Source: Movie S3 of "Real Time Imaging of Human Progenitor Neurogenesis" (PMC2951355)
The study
The authors grow human neural progenitor cells (hNPCs) from fetal cortex as neurospheres for 20 or more weeks, then use time-lapse imaging and antibody staining to follow the shape and behaviour of individual cells and ask how these cultures make neurons.

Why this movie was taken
It is part of the neurosphere series, in which cells are followed with their cell-cell contacts kept, for comparison with dissociated cultures. Lenti-GFP infected hNPCs were mixed 1:500 with uninfected hNPCs, so that single labelled cells can be seen inside a whole sphere. The spheres were plated on poly-L-lysine and laminin without growth factors. The single grey channel is GFP fluorescence, showing the labelled cell body and its processes; unlabelled neighbours are not visible. Images in this series were taken every 3 min for 2 or more days; the movie is a cropped excerpt of 112 frames, and whether every acquired frame is kept is not stated. There is no printed clock or scale bar.

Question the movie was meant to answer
How do the cell body and processes of a single labelled hNPC in a neurosphere behave over time, and what becomes of the cell?

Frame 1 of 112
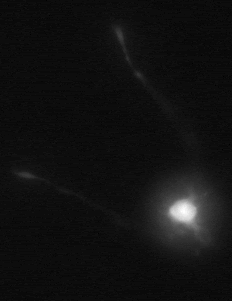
The system is a neurosphere of human cortical progenitors, a packed community in which each cell keeps its contacts with neighbours. Such progenitors are known from other work to resemble radial glia: they extend long processes, use adhesion and Notch signalling to stay undifferentiated, and can divide, sometimes while retaining a process, to make more progenitors or neurons. Here growth factors have been withdrawn and laminin supplied, conditions that favour leaving the proliferative state, process outgrowth and migration. Because only about one cell in 500 carries GFP, one cell's shape can be read inside an otherwise invisible crowd, and the movie asks whether it moves, divides, differentiates or dies.

At the start, the labelled cell has a compact, roughly rounded soma, where the thick cytoplasm holds most of the GFP, with short tapering stubs at its base. Two slender processes lead away from it for many soma diameters, each with a swelling near its tip and one with a further varicosity along the shaft. The swollen ends are probably growth cones or endfeet exploring neighbours or laminin. Both processes fade before reaching the soma, probably because they leave the focal plane, so their belonging to this cell is likely but not proven. The rounded soma alone cannot tell a resting cell from one nearing mitosis, nor progenitor from young neuron.

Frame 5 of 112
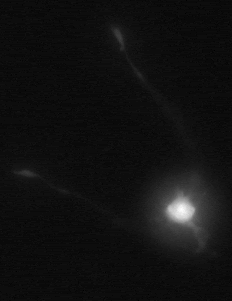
The cell is remodelling its short processes while its soma stays anchored. The stub on the side away from the two long processes has become a clearer, bent arm with a broad, irregular end that briefly forks and changes outline from frame to frame. This is probably actin-driven protrusion and retraction, testing nearby cells or laminin, although part of the gain in clarity could come from the arm moving into focus. On the opposite face, small projections appear and vanish within a frame or two, so none has yet become a stable process.

The long processes persist with little net growth. One shaft varicosity flattens into a slimmer spindle, perhaps as cytoplasm or organelles redistribute along it. That same process can now be followed faintly almost to the soma, strengthening the case that it belongs to this cell. The soma shows no migration relative to its processes, no furrow and no blebbing, so fate remains open.

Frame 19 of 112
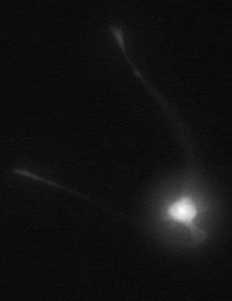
The cell keeps its long processes anchored while remodelling the short arm on the opposite side. The arm loses its forked, trailing end and draws back slightly into a stubbier process, mostly by mid-interval. Its new end is rounded: for several frames it shows a dim centre with a brighter rim, then fills in to a broad paddle by the end. This probably reflects a switch from narrow protrusions to a sheet-like, actin-rich ending with a ruffled or folded edge, with part of the arm retracted, though a tilt out of focus could shorten it too. Fine spikes still come and go around the soma, and none has consolidated.

Both long processes hold their tips in place, consistent with adhesion to neighbours or laminin, but their contents shift. One swollen ending thins into a longer taper reaching back along the shaft. In the other process, the spindle repeatedly condenses into a small bead at nearly the same place, suggesting local pooling of cytoplasm or organelles rather than steady transport.

The soma becomes slightly less pointed, with no clear translocation or division; its fate is still open.

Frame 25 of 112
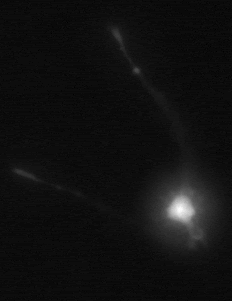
The cell keeps probing with its short arm, whose filled, rounded end opens again into a loop with a dim centre and brighter rim, then regains thin, ragged extensions beyond it. The loop persists over several frames and repeats a form the arm took earlier, so it is probably a real structure: a thin lamella with a thickened, ruffling edge, a fold around an unlabelled neighbour, or a large vacuole. The renewed extensions suggest that the earlier drawing back was one phase of a protrusion cycle, not lasting withdrawal.

The long processes stay anchored at their tips while their cytoplasm gathers into discrete swellings. The spindle in one condenses late in the interval into its sharpest bead yet, again near the same site, favouring local pooling. In the other, the long taper breaks into a shorter swollen ending and small varicosities nearer the soma; inward transport is possible, but no single swelling can be tracked securely.

The soma shifts only marginally and shows no furrow, so neither migration nor division has begun.

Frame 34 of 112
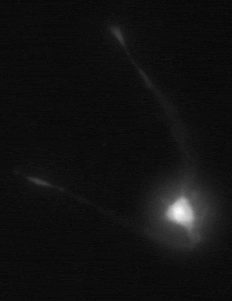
The cell is drawing cytoplasm inward along both long processes, while their outer ends mostly hold. In the process ending left of the soma, the swollen ending first shrinks to a small knob at the tip, then lengthens and, in the last few frames, gathers as a spindle about half a soma diameter closer in. A dim thread still reaches the old tip, so the process has thinned there rather than let go. Dynein-driven transport or actomyosin contraction could do this, and it may precede retraction.

In the other process, the bead spreads into a spindle that drifts somaward, so my earlier "local pooling" now looks incomplete: swellings can also travel.

The loop on the short arm fades into a more tapered base. A faint band now curves beneath the soma between this arm and the left process, so the arm may be that process's out-of-focus root rather than a separate, opposing process. The soma grows more angular, with only a slight shift and no furrow.

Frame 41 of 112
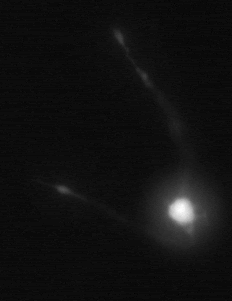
The cell is now pulling itself in. The left process, which had thinned while its tip held, appears to lose that anchorage: its swelling creeps somaward over most of the interval, with a faint speck still at the old tip. In the last step the swelling jumps about as far as in all the earlier steps together, and the trailing thread now ends well short of that site. Slow creep followed by a jump suggests contractile tension and then failure of a distal adhesion. A small stationary bead ahead of the swelling is no longer distinct, perhaps absorbed as the swelling arrived.

The other process also yields slightly at its tip in the last two frames, while its spindle condenses again into a bead. The short arm briefly shows a rounded, rimmed end again, then narrows and shortens. The soma loses its corners and becomes nearly round by the last frame.

Rounding together with withdrawal of several processes would fit preparation for mitosis, but general retraction or stress remain possible. I see no furrow or blebbing.

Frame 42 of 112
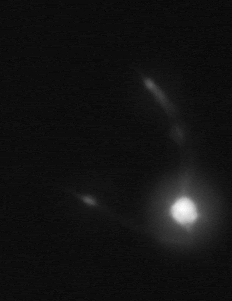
The cell has gone from tugging at single anchors to a coordinated, cell-wide retraction. The longer process, which had only begun to yield, lets go and withdraws its tip by about two soma diameters in one frame. The left process draws in by roughly one more soma diameter, and the short arm shrinks to a small stub. Each long process trails only a faint wisp, probably a retraction fibre.

The longer process returns along nearly its old path and is thicker behind its tip, so its cytoplasm is being gathered in rather than pinched off. Its tip now lies near the former site of the bead, which has probably merged into it.

The soma is rounder and perhaps slightly larger, as expected if it takes back process contents. Simultaneous loss of adhesion favours a global signal, such as the adhesion disassembly and Rho-driven cortical tension known from mitotic rounding. Entry into mitosis is now my leading guess, but with no furrow or blebbing visible, stress or early death remains possible.

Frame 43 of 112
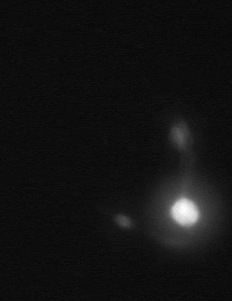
The cell continues its whole-cell retraction, and the pull has not slackened. The longer process draws its tip in by about two more soma diameters and collapses into a single broad swelling, at the place where a faint shaft swelling sat one frame ago, so the two have probably merged. The left process speeds up, moving in by roughly one and a half soma diameters. Both ends are now rounded. The left one still trails a very faint wisp of about one soma diameter, and a short, barely visible streak remains where the longer process had its tip one frame ago, so thin retraction fibres are probably still being drawn out or left behind. The blurred outlines fit processes shortening into a different focal depth.

A dim thread still links the longer process to the soma. The left swelling heads below the soma, supporting the idea that this process roots out of focus underneath. The short stub has gone, and the soma is smoother and slightly larger, probably as it takes back cytoplasm and cortical tension rises. This strengthens mitotic rounding as my leading guess, and the smooth outline without blebs argues against apoptosis so far, but there is no furrow yet.

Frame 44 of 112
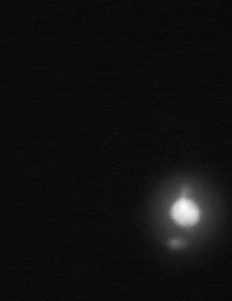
The cell has almost finished taking back its processes. In one frame the longer process draws its swollen end in by roughly one and a half soma diameters, leaving only a short, blunt stump on the soma. The stump is brightest at its base and no wider there than at its blurred outer end, so it looks like the last piece of a shaft with a little cytoplasm still gathered at its tip, now emptying into the cell body.

The left swelling disappears from its former place, and a blurred one appears just beneath the soma, where a faint glow lay one frame ago. If it is the same swelling, it moved about two soma diameters along the curved band seen earlier. That favours this band being the process's out-of-focus root, rather than the process joining the soma directly from the side.

The soma is slightly larger and hardly displaced, so the processes are coming to the cell body rather than pulling it along. Near-simultaneous withdrawal on both sides, with a smooth outline and no blebs, keeps mitotic rounding my leading guess. There is no furrow, so division is not yet shown and stress-driven retraction remains possible.

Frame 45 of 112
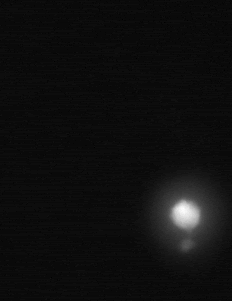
The cell has taken its longer process back completely. The blunt stump has emptied into the soma, leaving only a slight peak where the process joined. The soma has not visibly grown in this step, perhaps because the stump held little cytoplasm or the cell is rounding up in depth as well.

The other process is the last one out and has slowed. Its swelling moves only about a third of a soma diameter, sideways along the earlier curved band rather than straight toward the soma, and becomes rounder and dimmer. It now sits directly beneath the cell body, with a faint bridge rising to a small point on the soma's underside. This supports the view that the process roots there, out of focus. The dimming could mean that it is draining through this neck or sinking deeper.

The soma shifts very slightly toward the swelling, stays smooth and shows no furrow or blebs. Mitotic rounding remains likely but unproven.

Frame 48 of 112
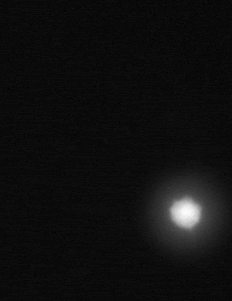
The cell completes its withdrawal by taking back the last process, and it is now a near-sphere with no extended arms. The dim swelling beneath it becomes a continuous, tapering stalk on the soma's underside, then a blunt cone, and finally little more than a small point. This gradual emptying argues that the process was still connected and drained into the soma rather than being pinched off, and it supports a root on the underside. The end now returns by only about a quarter of a soma diameter per frame, far slower than the earlier recoil, perhaps because most of the tension has been released and the remaining contents flow in through the base.

The soma becomes slightly wider and stays almost in place. Its edge ends faintly angular, with small points that may be process remnants or cortical ruffles; they are too slight to call blebs. The complete rounding without fragmentation fits mitotic entry, but no furrow is visible, so division remains unproven.

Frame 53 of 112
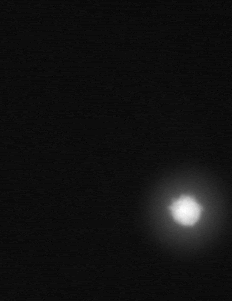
The cell holds itself as a compact sphere, having reached a plateau after the retraction. Its diameter hardly changes and no long process regrows, so the rounding is sustained rather than a brief recoil. Raised cortical tension probably maintains it, as in mitotic cells. If every 3 min frame was kept, this plateau has lasted about 15 min, which is compatible with the time before anaphase but not proof of it.

The last point on the underside is absorbed by about mid-interval, leaving that face smooth, while the opposite half stays uneven. By the end it bears small points on both flanks and a blunt one between them. These could be short filopodia, retraction-fibre roots or cortical ruffles; they do not swell into rounded blebs, so apoptosis still lacks support.

The soma shifts only slightly away from its smooth face. It neither elongates nor furrows, and diffuse GFP does not reveal the chromosomes, so division remains likely but unproven.

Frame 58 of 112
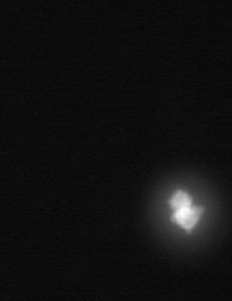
The cell now appears to divide, which turns mitotic rounding from a guess into the best-supported reading. It stays a smooth sphere for about two frames, loses its small flank points, then lengthens slightly. One frame later a notch cuts into one flank, and by the next the waist is pinched from both sides, leaving two joined lobes. This fits anaphase elongation followed by an actomyosin ring closing, with the notch-first pattern suggesting either one-sided furrow ingression or a tilted division plane.

The lobe nearer the former underside looks larger and brighter and bears several short, pointed projections. Unequal division is possible, but the brightest zone lies beside the waist, where the daughters probably overlap in depth, so their sizes cannot be compared safely. The projections may be cortical blebs released at cytokinesis or early protrusions as adhesion returns. Apoptotic fragmentation could also produce lobes, but a single central constriction after a smooth plateau favours division. Separation is not yet shown.

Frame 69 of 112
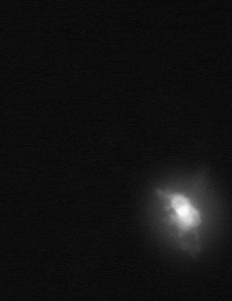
The two daughters appear to stay pressed together and enter a post-mitotic respreading phase. The short projections around the lower lobe shrink over the first few frames and its outline smooths, so they were probably transient cortical protrusions or blebs of cytokinesis rather than the start of lasting processes. The lobes now look closer in size, which weakens the hint of unequal division. The bright zone between them persists, consistent with overlap in depth, so abscission cannot be judged.

New outgrowth then begins. The lower daughter sends out a thin process that lengthens steadily, briefly carries a bead at its tip, and by the end is joined by a dim, veil-like sheet. The upper daughter follows later with a tapering arm on its far side, while small ragged protrusions appear along one flank. In the last frames a broad, blurred outgrowth just starts to emerge out of focus on the side where the mother's longer process had joined. This fits cortical relaxation and renewed Rac/Cdc42-driven actin protrusion as adhesion returns. Both lobes remain intact while extending, which argues against apoptosis. Whether the daughters are progenitors or neurons remains open.

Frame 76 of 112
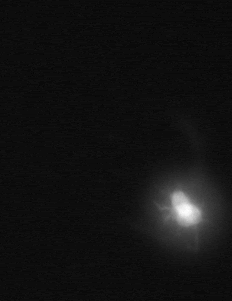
The daughters are moving from broad respreading to selective process building, and two blurred outgrowths now lengthen along the sides where the mother had its long processes. The one beyond the upper daughter extends by roughly two daughter-cell diameters, at a fairly steady third of a cell diameter per frame, and curves as it goes. A second, much fainter one appears from mid-interval beneath the daughters and runs along the curved course by which the mother's left process was withdrawn. Both lie outside the focal plane, so which daughter owns them is unclear. Actin-driven advance with microtubules filling in behind would fit; rapid regrowth along retained retraction fibres or an existing laminin or neighbour track is possible, but no fibre is clearly visible.

The upper daughter's tapering arm shrinks, leaves a thin spike for a frame or two, and is gone, so it was not a lasting process. The ragged flank protrusions sharpen into a few thin, filopodium-like branches, one lengthening by the end, while the lower daughter's veil thins to leave a slender strand. A spike on the opposite flank lasts only a few frames.

The daughters remain pressed together. Early process regrowth does not distinguish progenitor from neuron.

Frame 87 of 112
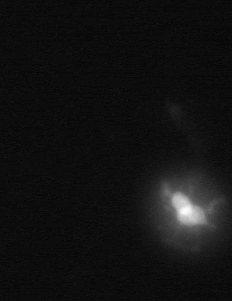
The daughters are consolidating a few processes while still testing many others. The long process advances by about another daughter-cell diameter early in the interval and gains a compact swollen tip, probably a growth cone. It then holds its position, and at the end the tip broadens and slips back slightly, as if growth has given way to local exploration. Its owner is still hidden out of focus. The fainter process under the daughters reaches its greatest length early, about three daughter-cell diameters along the curved path of the mother's left process, but then draws back and merges with a broad veil beneath the lower daughter. It probably failed to gain lasting adhesion.

The lower daughter polarises: its free end sharpens into a point that persists and draws out into a short taper, a better candidate for a lasting process than the earlier spikes. Beside it, a small stub grows late into a forked arm, probably by actin-driven branching. The upper daughter's thin flank branches are soon lost; a rounded flap follows and fades, then a broad, veil-like arm appears in the last step.

The bright overlap shrinks and the notch between the daughters deepens, so they are probably sliding apart in depth while staying in contact. Both remain intact, but their fate is unresolved.

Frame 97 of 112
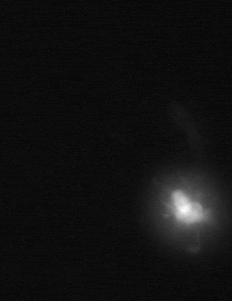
The daughters are pruning their trial protrusions and keeping only a few. The lower daughter's taper, which I had called a candidate for a lasting process, first reaches out as a thin strand, then fades by mid-interval, and its pointed end becomes rounded. Its forked arm thins to a distal speck and is lost, and the upper daughter's veil-like arm collapses early. Fine spikes then come and go around the upper daughter, and by the end a short, fuzzy protrusion appears beside the lower one. This probably reflects fast actin turnover without enough adhesion or microtubule entry to stabilise most extensions.

Two outgrowths persist. The long process nearly holds its reach, but its compact tip spreads into a more even, dim shaft, as if growth has paused, although focus may contribute. Beneath the lower daughter, the process that had followed the curved path continues to draw in, by roughly one more cell diameter, and its veil narrows to a strand with a small, broadened end. That end may be a forming growth cone, or the remnant of the withdrawn process held at an adhesion.

The notch between the daughters deepens, yet they stay in contact and intact. Their identity remains unresolved.

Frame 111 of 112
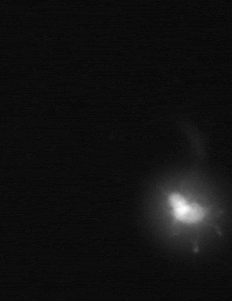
The daughters keep redistributing their outgrowth, with the lower one now the more active. On its outer flank the fuzzy protrusion gives way to a thin arm with a widened tip, which is soon lost. Another strand then reaches down and outward by about one cell diameter and ends in a small fork. This replacement fits actin-driven probing in which few extensions gain lasting adhesion. Its lower strand is the steadier one: the end stays in place while its broad tip condenses into a small knob, probably an anchored growth cone becoming more compact. The upper daughter's short bud disappears early, and its flank spikes vanish, return for two or three frames late on and are lost again.

The long process no longer holds its full reach. A swelling gathers along its shaft and creeps toward the cells by about half a cell diameter, spreading and dimming somewhat but still present at the end, while the distal end fades back by nearly one cell diameter. This looks like partial withdrawal with cytoplasm moving inward, as in the mother's processes before they let go, though focus could contribute.

The daughters stay intact and in contact. Their continued activity supports division over apoptosis, but shape alone leaves their identity as progenitors or neurons unresolved.

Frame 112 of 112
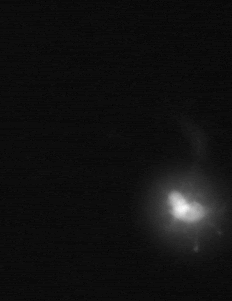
The daughters end the movie still in contact, intact and testing their surroundings, with only small changes in this last step. The lower daughter's forked strand dims to a faint speck near its former tip, and the weak projections on its flank and underside are barely detectable. This could be the start of another retraction, but all the fine structures soften together, so a slight focus shift may explain much of it. The strand ending in a knob keeps its end in place, as expected if that end is adhered, and its shaft looks straighter. The long process keeps its reach, so the partial withdrawal does not continue here.

Over the whole movie, one progenitor withdraws its processes, rounds up, apparently divides and gives two cells that regrow processes without moving apart. The earlier arms are therefore not inherited as visible processes. Whether the daughters are progenitors or neurons would need later tracking or marker staining.

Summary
Times assume every 3 min frame was kept. The labelled progenitor holds two long processes, probably by adhesion at their tips, while actin-driven protrusion probably remodels its short arm (frames 1–25, 0 to about 1.2 h). Cytoplasm then gathers inward along the long processes, and the left one creeps toward the soma (frames 25–41, to 2 h). Within four frames, about 12 min, distal anchorage fails and both long processes collapse, at up to about two soma diameters per frame. The last remnant is almost absorbed by frame 48. The cell stays round to about frame 55, then elongates and pinches at its waist by frame 58 (about 2.9 h). This sequence fits adhesion disassembly, cortical rounding and cytokinesis, although chromosomes and the contractile ring are not labelled. The two apparent daughters remain intact and touching to frame 112 (about 5.6 h). One long process regrows from about frame 69 to 80, and a fainter one follows the old left route to about frame 79 but is then drawn back. Many short protrusions are tried and most are lost. The soma hardly migrates throughout.

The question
The movie answers this partly. It clearly shows process behaviour: anchored processes with moving swellings (frames 1–41), nearly complete withdrawal within minutes (frames 41–48), and later regrowth (frames 58–112). The cell body stays in place, rounds up and appears to divide. The best evidence is the smooth plateau (frames 48–55), the single central constriction (frames 56–58), and two intact, extending lobes afterwards. Apoptosis is unlikely, because there is no progressive fragmentation. Abscission is hidden by overlap in depth, and no marker identifies the daughters, so the movie does not show whether they become progenitors or neurons. It follows one cell only.

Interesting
1. Both abandoned routes are re-entered. The regrown long process (frames 76–112) lies within about a third of a soma diameter of the proximal part of the original, and closer once slow drift is allowed for. A second outgrowth (frames 73–87) runs along the curved path of the left process, and the knobbed strand ends near the old short arm. In other cells, daughters respread along retraction fibres into the mother's footprint (PMC7614879). Faint remnants trail the retracting tips at frame 43, and a trace hardly above background lies along the longer route while the cell is round, but neighbour or laminin tracks could also preserve a route. The overlap is clear, its cause a guess. A membrane label with three-dimensional imaging, or ablating the track during rounding, would test this.

2. Withdrawal begins with slow inward movement of swellings, then accelerates on both sides almost together (frames 25–45), and no long process is visibly kept through division. In early human cortex, neuroepithelial cells retract the basal process at mitosis and both daughters regrow one, whereas radial glia keep a thinned, beaded fibre (PMC5290330). The labelled cell in Movie S4 of this study, described as dividing asymmetrically, keeps such a beaded thread. The contrast may mark a different progenitor type or mode of division, but with one cell each this is a guess. Local tension preceding a cell-wide mitotic signal could explain the timing. Cdk1 and focal adhesion reporters, with marker staining of many followed cells, would test it.

3. Protrusive activity differs between daughters and shifts toward the lower one late (frames 97–111). This may reflect different neighbours or unequal inheritance of fate regulators, or merely focus. Confidence is low. Many divisions should be tracked in three dimensions, then stained for progenitor and neuronal markers.

